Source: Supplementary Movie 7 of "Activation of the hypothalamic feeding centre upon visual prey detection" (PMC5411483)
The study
The authors use calcium imaging, laser ablation and toxin expression in zebrafish larvae to ask which brain areas take part in seeing prey and feeding.

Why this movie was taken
It belongs to a behavioural test of cells in the pretectal area (a visual region of the brain) labelled by the Gal4 line gSAzGFFM119B with UAS:EGFP. Cells were ablated with a two-photon laser at 4 days post-fertilization; previously unfed larvae were tested at 5 days. Left: control larva; right: pretectum-ablated larva. The frames do not say whether the control is the unirradiated or the olfactory bulb-ablated type, or whether ablation was on one or both sides. In the assay, each larva swims freely in a round chamber (20 mm diameter, 2.5 mm deep) with about 30 paramecia as prey, the small dots. Imaging is by stereoscope under ring-light illumination, not fluorescence; the colours appear to be a display look-up table for brightness and report no marker. The printed clock runs from 0 to 657 s. No scale bar.

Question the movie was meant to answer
How do the two larvae behave towards the paramecia, and does the number of paramecia in each chamber change over time?

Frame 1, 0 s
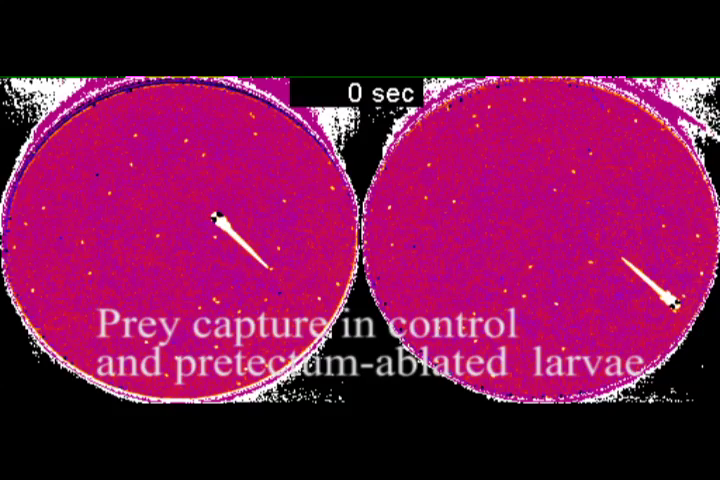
Each chamber holds a small predator-prey system: one hungry 5-day-old zebrafish larva and about 30 swimming paramecia. At this age the yolk is running low and the larva must start catching food, largely by sight. In other larval zebrafish work, retinal ganglion cells responding to small moving objects send axons to the optic tectum and to the pretectum. These areas help recruit hindbrain and spinal motor circuits, so the larva converges its eyes, turns toward the prey with fine tail bends, approaches and captures it by a strike or suction. The pretectum may also link prey detection to hypothalamic feeding centres.

The experiment asks whether hunting still works after laser removal of the labelled pretectal cells. Lost prey serve as the readout, since a paramecium that is eaten disappears from the count.

At the start, prey are plentiful and scattered through both chambers, so both larvae have targets. The control larva lies in open water, while the ablated larva is near the wall with its head toward it. Both bodies are straight, with no tail bend suggesting a turn at this instant. One still frame cannot show whether either larva has noticed prey, and the eyes are too coarsely resolved to judge convergence. The ablated larva's position by the wall is not yet evidence of a deficit.

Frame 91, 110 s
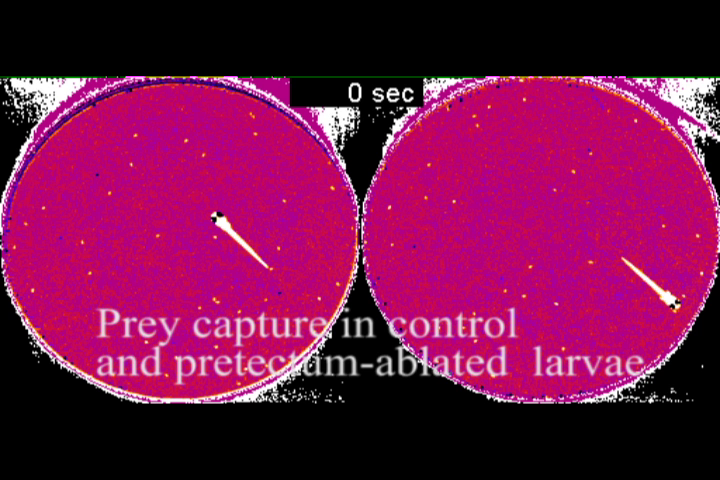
Neither larva has begun to behave yet, because no experimental time has passed: the printed clock still reads 0 s, so the opening moment is being held under the title. The paramecia support this. They are ciliates that normally swim at about a millimetre per second, so in 110 real seconds they would have scattered across a 20 mm chamber, yet every one sits exactly where it was, in both chambers. The larvae likewise keep the same position and straight posture.

The stillness of the two fish therefore says nothing about resting, failing to notice prey or a lost drive to hunt, and the unchanged prey number is not evidence that either larva is failing to feed. This moment remains the shared baseline, with prey available to both animals, against which later losses of paramecia can be compared.

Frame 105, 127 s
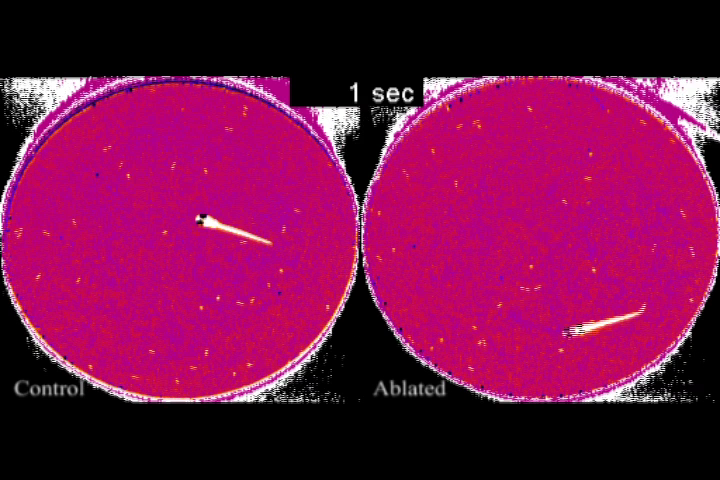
Both larvae are now swimming, and the printed clock advances by only about a second. The control makes a small leftward turn of roughly 25 degrees, while its head moves only about a millimetre. The turn brings its snout closer to the direction of a paramecium ahead and to its left. This could be an orienting turn toward prey, but routine exploration can look the same, and eye convergence cannot be seen.

The ablated larva first edges about a millimetre closer to the wall, then turns right by about 120 degrees and swims off, its head ending several millimetres away. A paramecium close to its left side is passed without being taken and is still there after it leaves. Its hindbrain and spinal swimming circuits can evidently still drive a vigorous turn and swim, so any later feeding deficit would not mean simple paralysis. A turn this large, made almost at the wall, probably reflects avoiding it or a startle-like response rather than the fine steering of a hunt.

The paramecia have begun to shift and remain plentiful. No capture is evident, and one second is too short to compare feeding.

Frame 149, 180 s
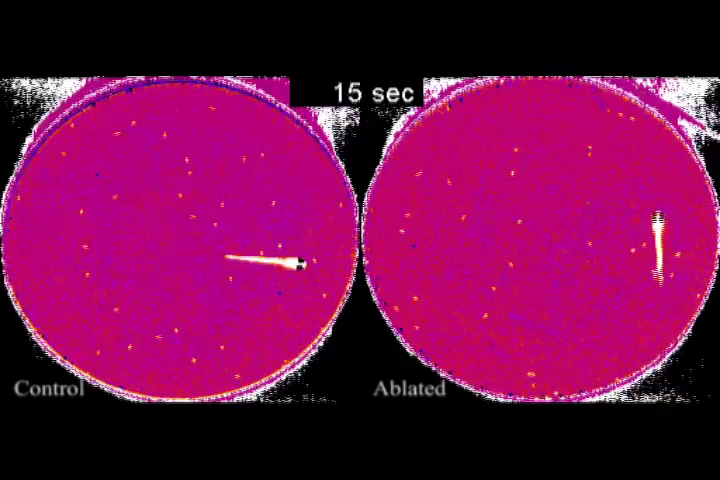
Both larvae are searching actively, each by the intermittent swimming typical of this age, in which hindbrain and spinal circuits drive short bouts separated by pauses. The control first holds still, so its earlier turn led to no immediate approach. It then makes successive left turns through open water, its tail caught mid-beat at 8 s, before swinging back to the right. At 13 and 15 s it has a paramecium less than a millimetre ahead of its snout. This fits prey tracking, but a chance encounter would look the same, and no strike is visible.

The ablated larva swims as readily but returns to the wall by 3 s, which weakens my wall-avoidance reading of its first turn. It then turns back and travels along the chamber's edge, with no clear pursuit. This could reflect missing prey signals or ordinary wall-following; 15 s cannot separate them.

Paramecia remain abundant in both chambers, with no convincing loss to feeding yet.

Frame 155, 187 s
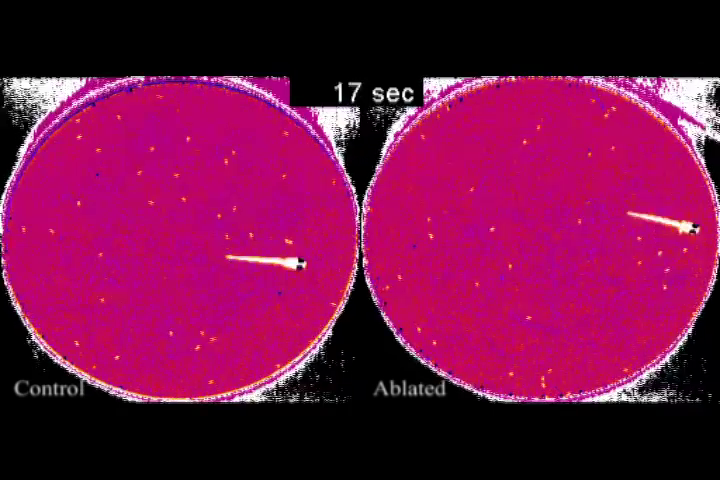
The control larva is pausing between swim bouts: it holds the same place and heading from 15 to 17 s with no visible tail beat. The paramecium that was just ahead of its snout is no longer there at 17 s, yet there was no lunge; it probably swam off to the larva's left. This weakens my prey-tracking reading, although a hunting larva can also pause to fixate its target.

The ablated larva finishes a short forward bout with its tail beating, coasts to a stop, and pauses. It then turns right by about 100 degrees within a fraction of a second, ending with its head toward the wall, so wall avoidance does not explain this turn. A paramecium lay close to its right side just beforehand, so a prey-evoked turn is possible, but so is a spontaneous or startle-like one. No sustained pursuit or clear capture follows, and the body could hide that prey.

Fast turning circuits clearly still work after ablation. Prey remain plentiful in both chambers.

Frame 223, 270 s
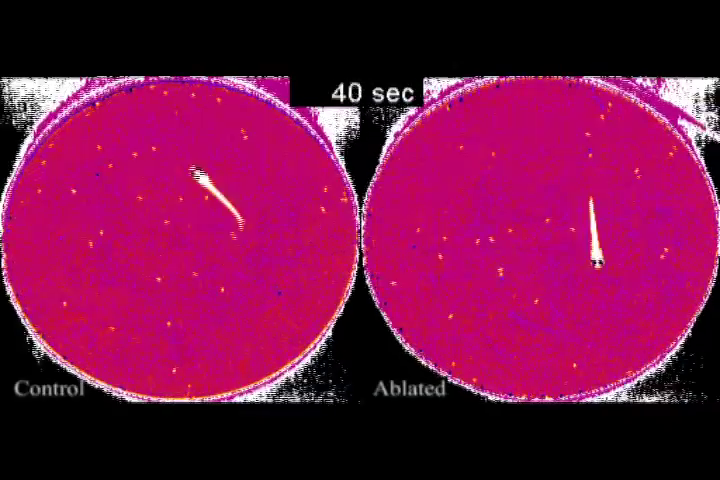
Both larvae are now exploring widely, each covering about 50 mm in 23 s. At about 19 s the control turns left by roughly 60 degrees toward paramecia that had drifted along its left side, which revives my prey-tracking reading, although one ends beside its right eye and is not eaten. Near the wall at about 27 s, a paramecium lies under a millimetre ahead of its snout. The larva darts forward over it, the dot vanishes, and it then holds still for over a second. This is a possible strike, probably using tectal and pretectal signals, but a faint dot just ahead afterwards could be the same prey. It later rests, makes a sharp turn at the wall at 36 s, probably an avoidance turn, and by 40 s is far across the chamber.

The ablated larva beats its tail strongly and twice leaves the wall region for the middle of the chamber, which weakens my wall-following explanation. Bout and turning circuits therefore appear to work after ablation. The paramecium beside it during its sharp turn at 17 s is not seen once its body clears that place, so a capture there is possible too.

Prey remain plentiful in both chambers, and small count differences are unreliable: in the ablated chamber, one dot never moves and is probably not a swimming paramecium. Only sustained prey loss can reveal a feeding difference.

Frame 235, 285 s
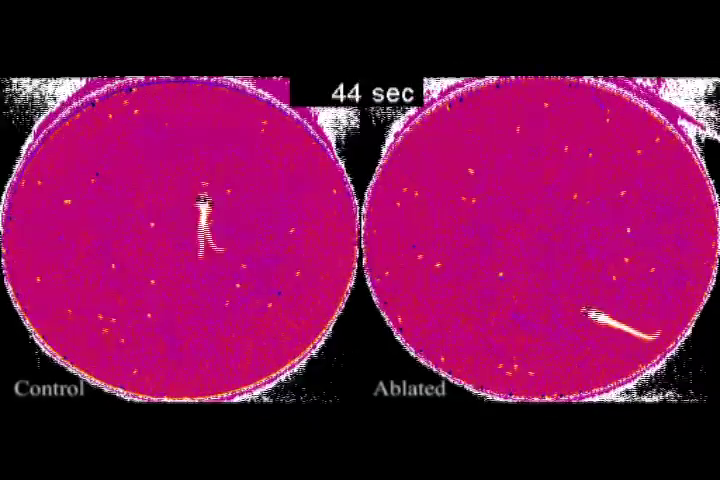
The control larva is now looping rather than crossing the chamber, swimming over 11 mm but ending only about 1.5 mm from where it began. It moves forward about 2 mm, swings left by more than 120 degrees between 41 and 42 s, then turns right in steps, the last about 120 degrees within a second, with its tail caught in two positions. A paramecium drifting behind it before that turn ends up under a millimetre ahead of its snout. This fits visually guided orientation to prey, though so large a turn toward a target behind it is unusual for hunting and could be coincidence. No strike is visible.

The ablated larva advances almost straight toward the wall in shrinking steps, with no paramecium clearly leading it. Roughly 1.5 mm short, it turns right by roughly 140 degrees and heads away, probably avoiding the wall. Its steering and speed control therefore still work, but nothing shows it responding to prey.

Both chambers remain well stocked, with no convincing loss of paramecia yet.

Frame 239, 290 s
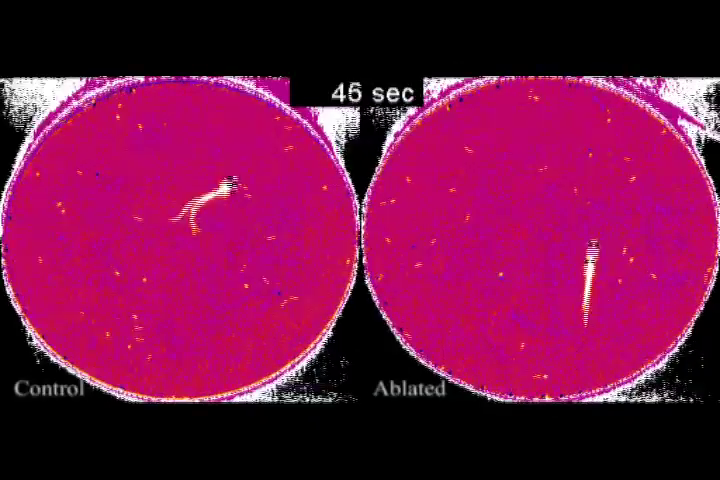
The control larva is making its best candidate for a hunt so far: several small, same-direction turns rather than one large reorientation. It swings right by about 20 degrees, pauses, then turns further in two small steps with its tail bending, ending roughly 50 to 60 degrees from its starting heading, with its head displaced only about 2 mm. Paramecia lie about a millimetre ahead and to its right, so the turns carry its snout toward them. In other larval zebrafish work, retinal signals through the tectum and pretectum drive such graded orienting turns. That circuit is probably engaged here, though eye convergence is not resolved and no strike or capture is visible.

The ablated larva glides on, flicks right by about 55 degrees almost instantly, then swims straight for a millimetre or two. It passes paramecia a couple of millimetres to its right without turning toward them. Bout generation is intact, but one ignored encounter does not prove impaired prey detection. Prey remain plentiful in both chambers.

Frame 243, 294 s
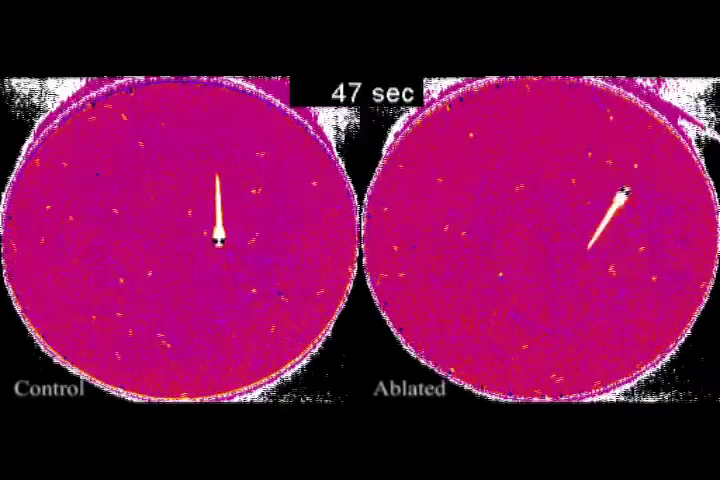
The control larva's right turn has carried it past its likely target, which weakens my hunt reading. It swings on through about 120 degrees with strong tail bends, then stops with a straight tail. The paramecium just ahead and to its right at the start is still swimming, now behind it, so it was not caught. Another lies within a millimetre of the head's right side but draws no turn while the larva pauses. Exploratory turning now seems likelier, though the larva could have switched targets.

The ablated larva advances about 4.5 mm in bouts while turning right by only 20 to 25 degrees in all. This brings it within about 1.5 mm of a slowly drifting paramecium that now lies nearly ahead, so my point about it ignoring prey on its right is weakened. Spared visual pathways could be guiding this approach, but chance alignment would look the same. No strike is visible and prey remain plentiful in both chambers.

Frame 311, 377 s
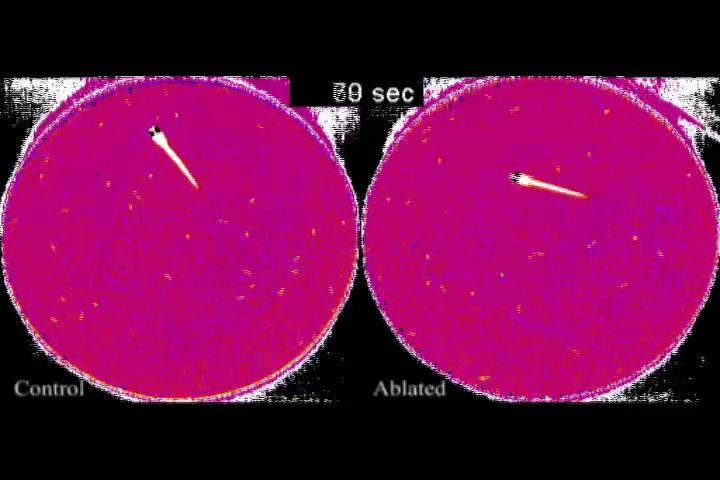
Both larvae are still roaming, and the drive to explore looks similar in each. From 47 to about 70 s the control swims roughly 75 mm and the ablated larva about 55 mm, mostly through open water and with large heading changes. This further supports intact hindbrain and spinal locomotor control after ablation, and makes wall-following an even poorer description.

The control makes a more hunt-like move at about 58 s. After a dash of 4 to 5 mm it stops briefly with a paramecium just over a millimetre straight ahead, then darts over it, and that paramecium does not reappear when its body has cleared the spot. This is a candidate strike, but the larva swims straight on and the mouth is unresolved. After 62 s it loops out almost to the wall and back, then slows, displacing its head by only about 2 mm from 66 to 70 s with short turns and a pause.

The ablated larva's approach ends without a resolved strike: at 48 s the paramecium passes just beside its left eye, and the larva turns right by about 40 degrees and leaves. A dot emerging beside its path soon afterwards is probably that prey, uneaten. Both chambers remain well stocked, with no convincing difference in feeding.

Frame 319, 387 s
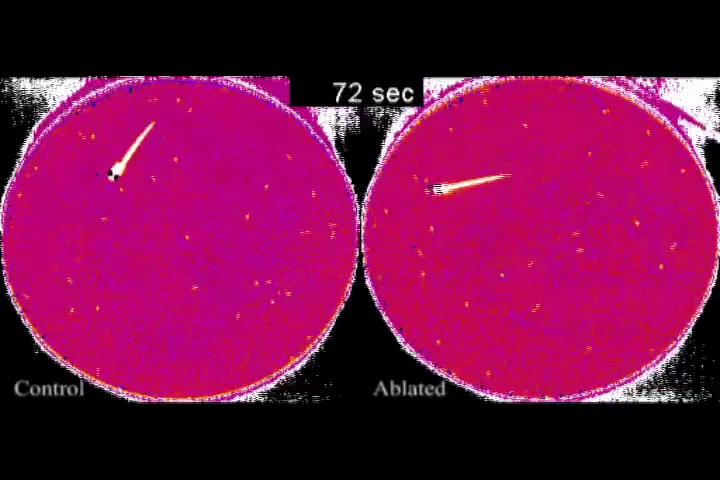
The control larva makes its search more directed, turning left by about 100 degrees in two stages. It swings roughly 65 degrees almost at once, then continues with strong tail bends, and by 72 s pauses with a straight tail. Its head moves about 3.5 mm to where paramecia had been, off its left side at 70 s. On the way, at about 71.5 s, one paramecium lies at its snout and is lost from view as the larva edges forward, so this may be a short strike, though the head now covers that spot. Another lies under a millimetre ahead and slightly left. This fits prey-directed orientation better than most earlier turns, though prey are dense enough for coincidence.

The ablated larva swims forward about 4.5 mm in shrinking bouts with a pause, curving left by only about 25 degrees. Paramecia lie a few millimetres ahead, so spared visual circuits could be guiding it, but ordinary cruising looks the same.

Prey remain plentiful in both chambers. Several dots in the ablated chamber, not just one, keep their place and may not be swimming paramecia, so counts there could overstate available prey.

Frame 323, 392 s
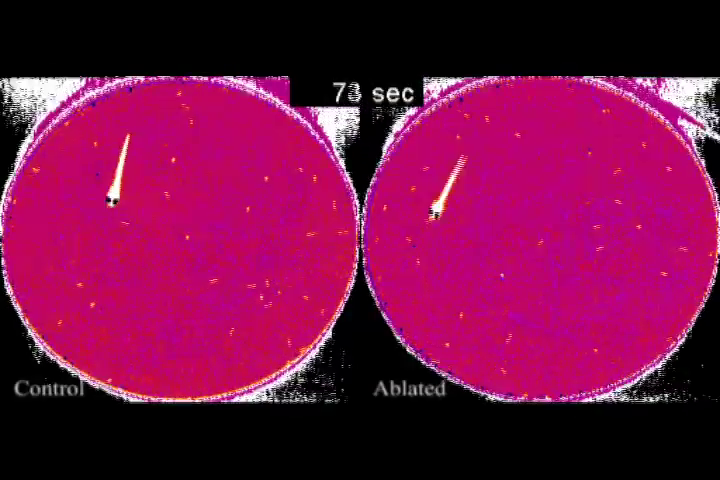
The control larva makes another possible feeding strike. It holds still while a nearly stationary paramecium lies under a millimetre from its snout, ahead and slightly left. In two quick steps it then turns left by roughly 25 degrees, its head advancing about 1.5 mm past the prey's position. That paramecium is lost from view at the first step, while neighbouring ones can be followed as they drift. This strengthens the prey-directed reading of its last turns: tectal and pretectal signals probably drove the final small correction and the forward bout. Capture remains unproven, because the mouth is not resolved and the body could be hiding the prey.

The ablated larva pauses, then turns left by about 50 degrees in a fraction of a second and moves about 1.5 mm. Paramecia had been off its left side, so spared visual pathways could have triggered this turn, but a spontaneous one looks the same. No strike is visible there, and both chambers remain well stocked.

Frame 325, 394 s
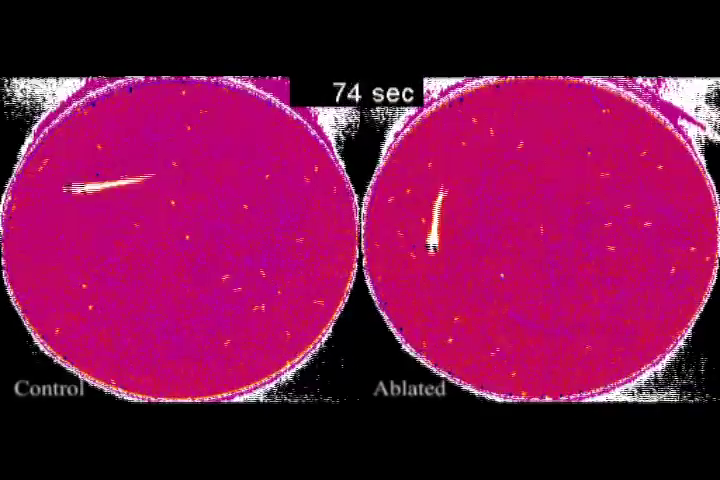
The control larva breaks off after its possible strike. In one abrupt bout it turns right by roughly 70 degrees, and its head ends about 2.5 mm away. This is probably a return to searching, not a new pursuit. As its body swings aside, a paramecium emerges beside its flank, about 0.7 mm from where the targeted one was last seen. Drifting at an ordinary paramecium speed while hidden under the body, it could be that same prey, or the one lost at the snout just before. My capture reading is therefore weaker, although only one of those two has come back into view.

The ablated larva swims forward about 2 mm while veering left by roughly 15 degrees, its tail still bending at the end. A paramecium that lay about half a millimetre ahead of its snout, slightly to the right, stays in place as the larva slides past, and remains visible beside its right flank. This prey was not eaten. Such a near pass fits a failure to recognise or aim at prey when pretectal input is lost, but normal larvae also ignore or miss prey, so one encounter cannot settle it. Both chambers remain well stocked.

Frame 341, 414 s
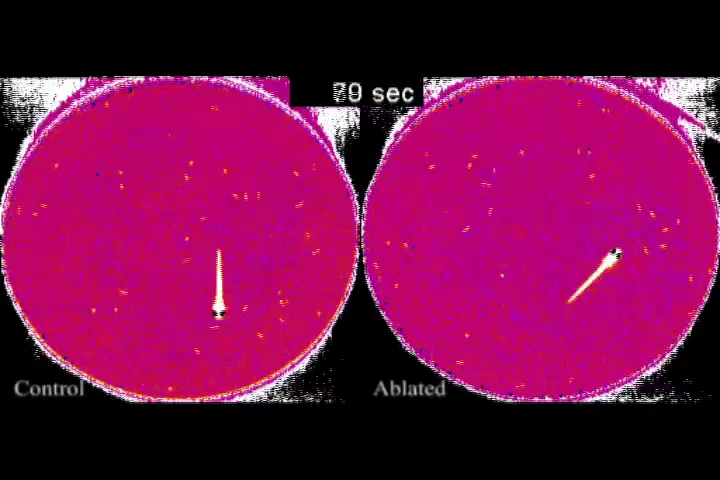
The control larva abandons local searching and shifts to long-range travel. It coasts, turns left by about 50 degrees, then partly back to the right, ending close to the wall with its tail bent. Within the next second it reverses course and its head moves roughly 11 mm into open water, the fastest displacement of these few seconds, probably wall avoidance. At least one paramecium is visible where its head had been at the wall, so that visit shows no sign of a capture. Smaller right turns follow, then a straight-tailed pause.

The ablated larva glides about 3 mm, pauses, and turns left by roughly 80 degrees. Later bouts and smaller left turns carry it toward a loose group of paramecia, the nearest now under 2 mm from its head, ahead and to its right. Spared visual pathways may be guiding it, but a curved exploratory path would look the same, and no strike is visible.

Both chambers remain well stocked, and the control's earlier possible capture stays unproven, since drifting prey prevent checking the vacated water.

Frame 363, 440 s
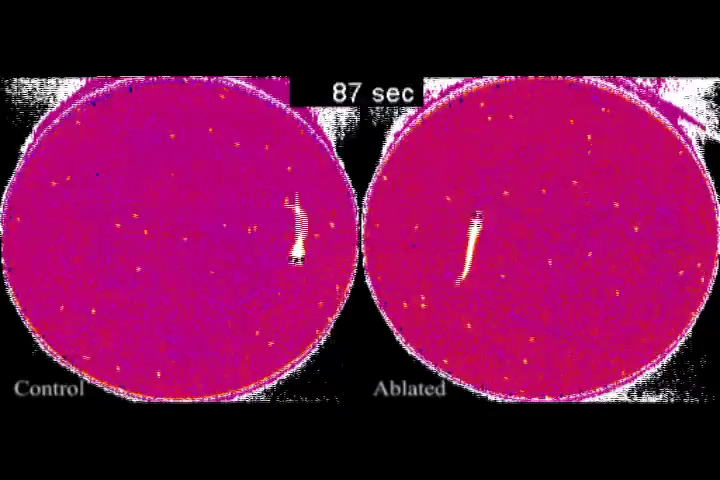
The control larva is in a fast search phase, while the ablated larva moves in fewer bouts with longer pauses. Between 79 and 87 s the control's head covers about 40 mm, nearly three times the ablated larva's 14 mm. It crosses open water to the wall, is about 9 mm away a fraction of a second later, nears the wall again and turns back, so wall avoidance probably explains much of this. At about 85 s a left turn leaves a paramecium about a millimetre ahead and to its left, but the larva slides past and that prey remains visible beside its body.

The ablated larva does not approach the group of paramecia ahead of it. By 81 s it has swung round by roughly 150 degrees and moved about 5 mm away, which weakens my suggestion of visual guidance. It pauses, then makes two right turns of about 50 to 60 degrees, so its steering circuits still work. Missing prey signals could explain the departure, but normal larvae also abandon prey.

No strike is resolved, and each chamber still shows nearly thirty dots, giving no clear evidence yet of different feeding.

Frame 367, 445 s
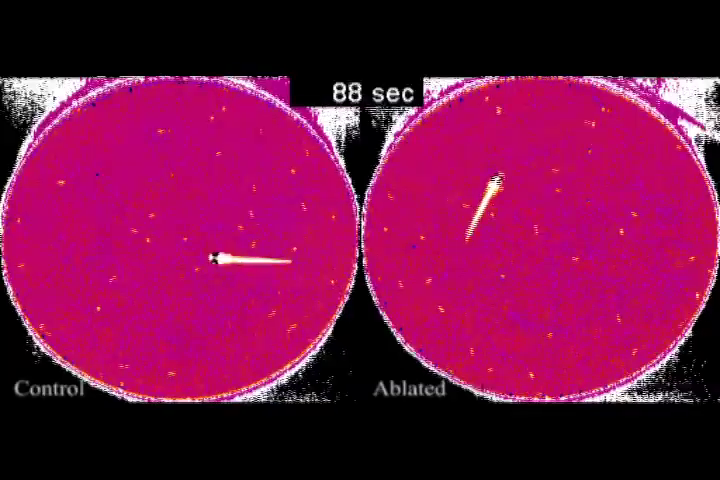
The control larva turns away from the nearby wall with a strong tail beat and a roughly 90-degree right turn, completed in under a second. It turns about 20 degrees, straightens its tail, then swings the rest of the way while its head advances about 3 mm, and coasts to a near stop. Several paramecia had been on its right, but it glides past them and they remain visible beside its body. A paramecium probably lies about a millimetre ahead and slightly left, so the pause could be the start of prey fixation. Routine exploration is likelier, because no fine correction or strike follows.

The ablated larva swims forward about 2.5 mm, veering right by only 10 to 15 degrees, with no prey close in front. This looks like cruising driven by intact hindbrain and spinal circuits, and its continued motion shows its earlier long pauses were not lasting inactivity. Prey remain abundant in both chambers, with no feeding difference yet.

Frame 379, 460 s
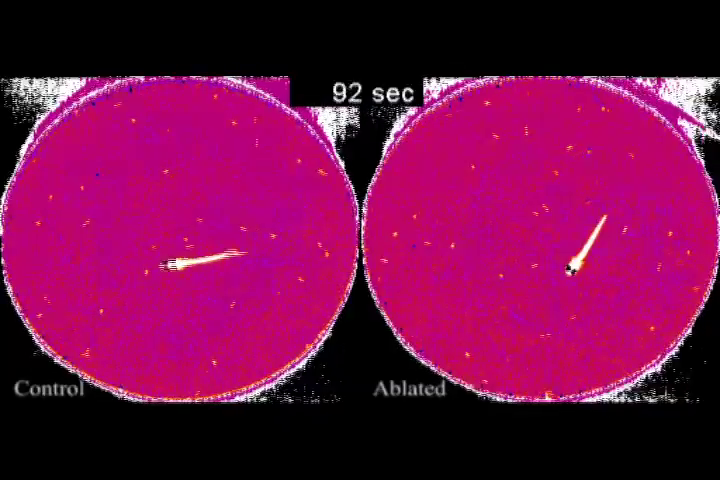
The control larva switches from large turns to small, slow forward bouts. After a brief pause it turns left by only about 15 degrees with a short tail beat, then creeps forward, its head advancing about 2.5 mm overall. A paramecium ahead and slightly left ends about a millimetre from its snout. This fine correction makes prey approach more plausible than the routine exploration I favoured last time. Tectal and pretectal signals are probably guiding it, though eye convergence is unresolved and no strike is visible.

The ablated larva turns right by about 95 degrees, then glides roughly 5 mm in shrinking steps. This brings a paramecium within about 1.5 mm, ahead and to its left, yet the larva abruptly turns right by about 100 degrees, away from it, and that prey remains visible. Failed prey recognition would fit, but so would spontaneous turning. Bout and turning circuits clearly still work. Prey remain abundant in both chambers, with no clear feeding difference.

